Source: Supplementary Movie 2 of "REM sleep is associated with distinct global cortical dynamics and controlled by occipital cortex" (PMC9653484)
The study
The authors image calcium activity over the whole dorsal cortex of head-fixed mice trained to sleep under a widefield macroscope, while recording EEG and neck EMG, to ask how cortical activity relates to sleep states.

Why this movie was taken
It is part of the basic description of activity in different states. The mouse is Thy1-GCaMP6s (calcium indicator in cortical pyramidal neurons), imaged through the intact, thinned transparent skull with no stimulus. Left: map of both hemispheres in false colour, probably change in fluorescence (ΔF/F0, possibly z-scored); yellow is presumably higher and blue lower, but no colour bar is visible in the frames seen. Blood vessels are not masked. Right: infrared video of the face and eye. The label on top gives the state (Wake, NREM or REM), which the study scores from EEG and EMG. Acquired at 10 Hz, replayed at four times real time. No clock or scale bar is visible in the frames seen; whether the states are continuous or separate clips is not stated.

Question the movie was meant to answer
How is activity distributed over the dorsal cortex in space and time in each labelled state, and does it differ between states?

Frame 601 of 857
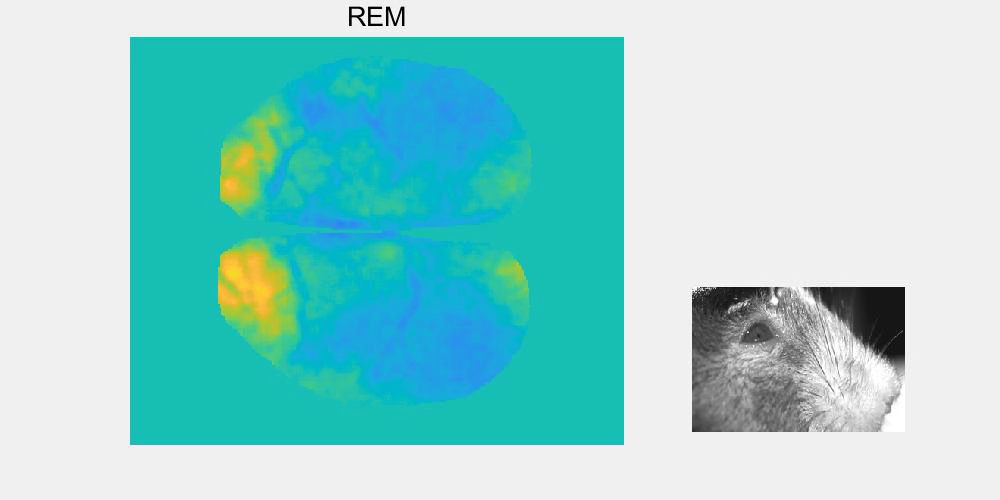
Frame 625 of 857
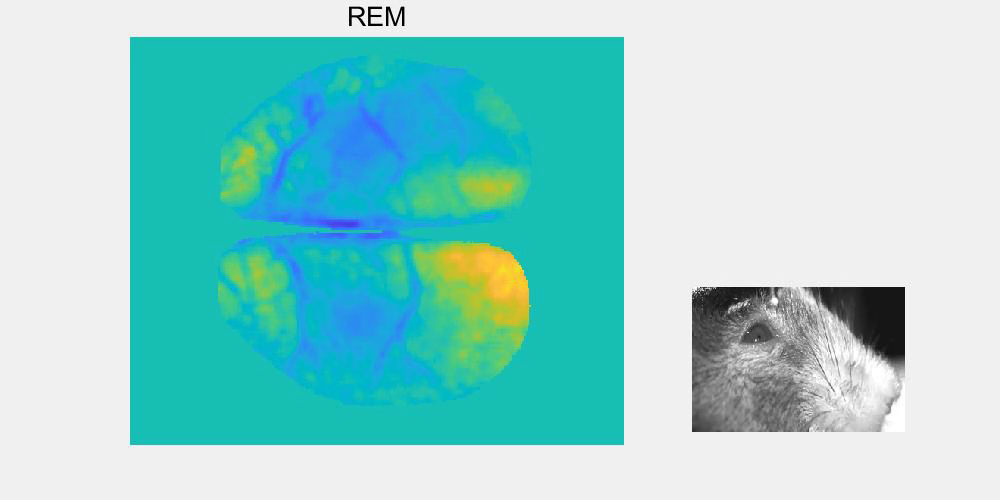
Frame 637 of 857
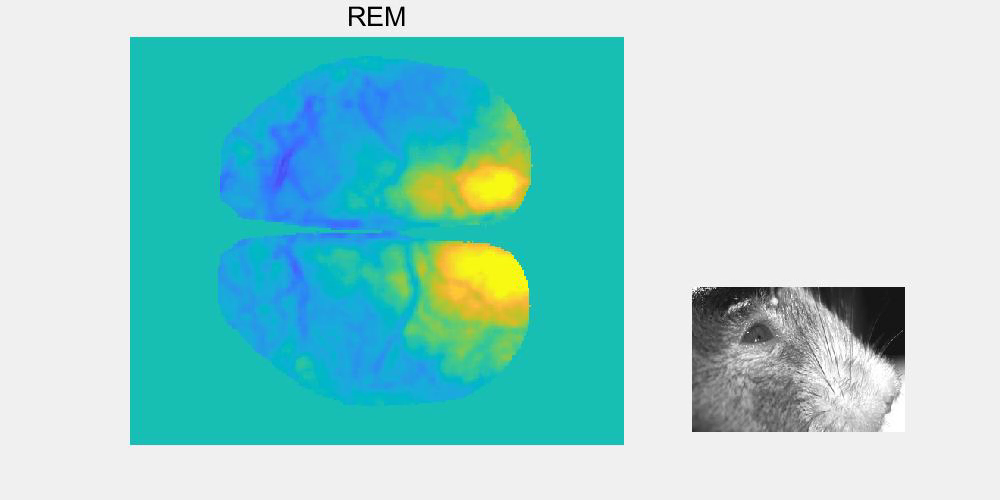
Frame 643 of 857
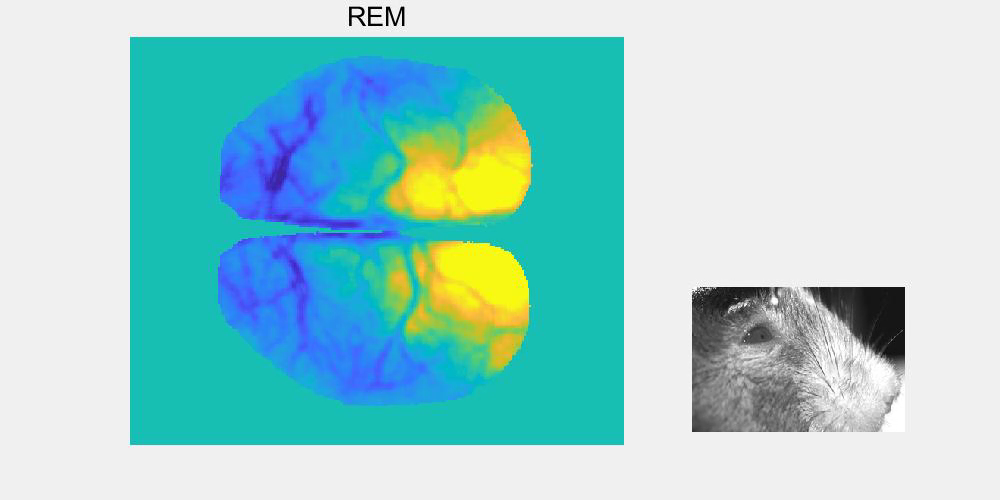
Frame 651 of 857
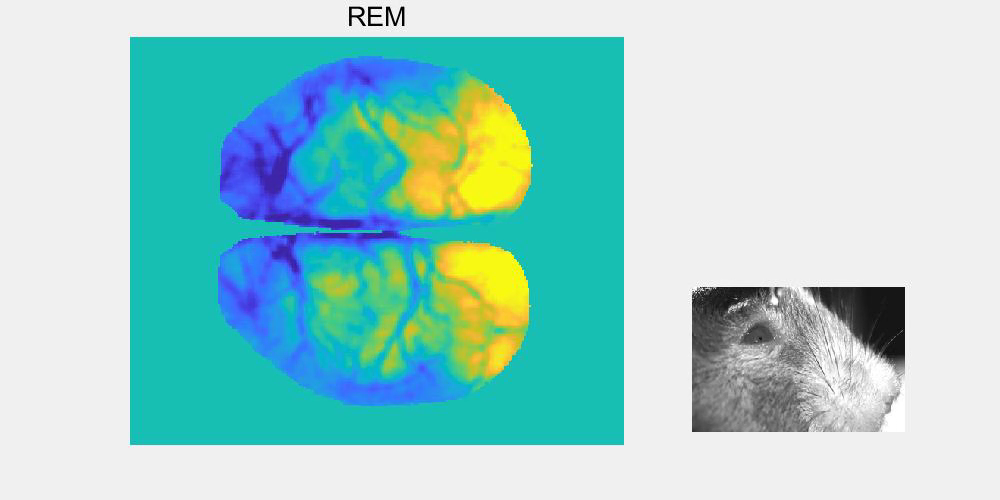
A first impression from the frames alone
The retrosplenial event builds for about 2 s before the first abrupt REM eyelid movement, as if it led the switch into a face-moving REM substage. Seen: frontal activity fades, and a retrosplenial core appears (about frame 617) and strengthens in both hemispheres while the eye is steady and the snout makes only small shifts. The eyelid narrows abruptly only around 638-643, and facial or eye movements recur until about 783. Inference: the abrupt movements may mark a phasic, active REM substage that begins after posterior-medial cortex is already engaged. A slow cortical change leading the substage is a different claim from single twitches preceding single surges. Mouse REM is known to mix quiet and twitch-rich periods. This is one onset in one clip, so the order could be chance.

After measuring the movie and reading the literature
Retrosplenial rise precedes one REM eyelid twitch
In one REM clip, activity at the back midline of the mouse cortex climbed for about two seconds before the first sharp eyelid movement, but the snout was already moving, later eye movements showed no consistent lead, and a link between this area and the face-moving part of REM sleep is already published.

The test that would decide this, many REM bouts aligned to the first movement after quiet, with EMG and corrected signals, cannot be run on these files; nor can silencing. The nearest available test came out against a general lead: over sixteen eye-movement onsets in two movies, retrosplenial change beforehand averaged zero, with rises in 2 of 6 and 5 of 10.

The order the first reader saw is nevertheless in the pixels. Retrosplenial signal climbs in both hemispheres from frame 615-619 to near the display maximum at 639, while lid and pupil are still; the lid narrows at 641. Visual cortex rises partly during the ramp, then steps up sharply after the lid movement as frontal cortex falls further. The ramp is thus retrosplenial-led, not retrosplenial-only.

The proposed meaning fails in this clip. Whisker pad and muzzle were moving well above the NREM level for most of frames 597-627, and were stillest late in the ramp. What begins at 641 is eye and lid movement, not a face-moving substage. The REM clip appears spliced in at 557 (inferred), so its earlier history is unknown.

Movie 3, a record running from NREM into REM, gives one more first eye movement. Retrosplenial cortex is high for one to two seconds before it and visual cortex surges about one second after. So the lead holds in 2 of 2 first movements. But an equal rise 3.2 s earlier collapsed with the eye still. A rise after eye movement is detected in movie 3 but not clearly in movie 2, where the retrosplenial signal is often clipped. In the published average, PC1 is near flat until shortly before eye movement and peaks about 0.4 s after; occipital activity also rises after pontine waves. A shared brainstem drive would account for this, but is inference: no pontine signal accompanies these movies.

Threshold crossing puts retrosplenial before visual cortex in 6 of 6 surges in movies 4 and 5, but its higher baseline favours that, and correlation lags are at most 0.2 s. Global-signal removal, vessel darkening and clipping limit claims about size and exact onset.

The idea is not new. The source paper shows higher PC1 in phasic than tonic REM, defined by facial movement. A review I opened says Dong et al. 2022 found retrosplenial cortex to start REM waves and to track the quiet-to-active transition, and silenced it; the original was not read. What is left is narrow: whether the first eye movement of a bout, unlike later ones, follows a retrosplenial rise. Two clips cannot settle that.

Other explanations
1) RSP drives or permits a quiet-to-active REM switch (the reader's idea): about 0.12 for this clip. For: 2 of 2 first eye movements follow an RSP rise; Dong et al. 2022 (known only through the review). Against: snout already active; full RSP rise without eye movement for 3.2 s; no mean lead. Causation untested.
2) The ramp belongs to the NREM-to-REM transition and the first eye movement simply comes later. For: in movie 3 RSP waves grow through the label change at 365, about 10 s before the eye moves. Against in movie 2: the ramp begins 5.8 s after the REM label, with RSP low. Not excluded.
3) Snout or off-camera body movement starts the ramp. For: pad movement at 605-615 just precedes it. No EMG in the movie. Not excluded.
4) Haemodynamics or global-signal removal. For: vessels darken during the ramp; the paper regresses out the global signal, so frontal fall and RSP rise are partly coupled; map mean stays -0.04 to -0.01 through the ramp, although it still correlates with RSP in REM (r 0.79). Against: the rise is regional, bilateral and parenchymal; 405 nm frames in movie 1 look weak (viewed, not measured). May distort size and onset; unlikely to make the RSP core.
5) Chance order from slow RSP fluctuations. Consistent with the event test; not excluded.

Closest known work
Nearest paper OPENED: PMC9653484 (source). Same: RSP-origin spread, phasic/tonic difference, eye-movement-aligned PC1. Differs: no first-event RSP ramp described in what I read.
PMC12714901 (review, OPENED at passages) describes Dong et al. 2022, Nat Neurosci, 'Cortical regulation of two-stage rapid eye movement sleep' (not found in PMC, NOT OPENED): RSC as starting point of REM waves, RSC patterns matching the quiet-to-active REM transition with eye, facial and whisker movements, and optogenetic inhibition of RSC excitatory neurons. This is essentially the proposed idea and test. Whether it gives a lead in seconds over the first movement is unknown to me.
Abstract only: PMC8219679 (hippocampus-RSC interaction increased in phasic REM, rats); PMC6220670 (human retrosplenial activation locked to REM eye movements); PMC10602053 (mPFC regulates phasic eye-movement density in mice); PMC6864097 (Nucleus papilio neurons fire before REM eye movements, a brainstem source).
Left as new: only the order at the first eye movement, 2 of 2 clips.

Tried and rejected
Repeated frames: none. Clipping before the event: little, but RSP is clipped at several later onsets, which weakens the RSP event test; unclipped PC1 in movie 3 also shows no lead. The 557 face jump was rejected as a movement, being a likely splice at the label change. A general RSP rise before eye movements: not found. RSP crosses 0.4 before V1 in 6 of 6 surges in movies 4-5, by 0.3-2.1 s, but RSP has the higher baseline, which biases this; cross-correlation lags are only 0 to 0.2 s in movies 2-5, so I do not rest the claim on it. The printed eye trace in movie 3 is offset from the video pupil in my digitisation, so timing came from the video. Wrong rows were cropped in the first label searches, corrected in a check.

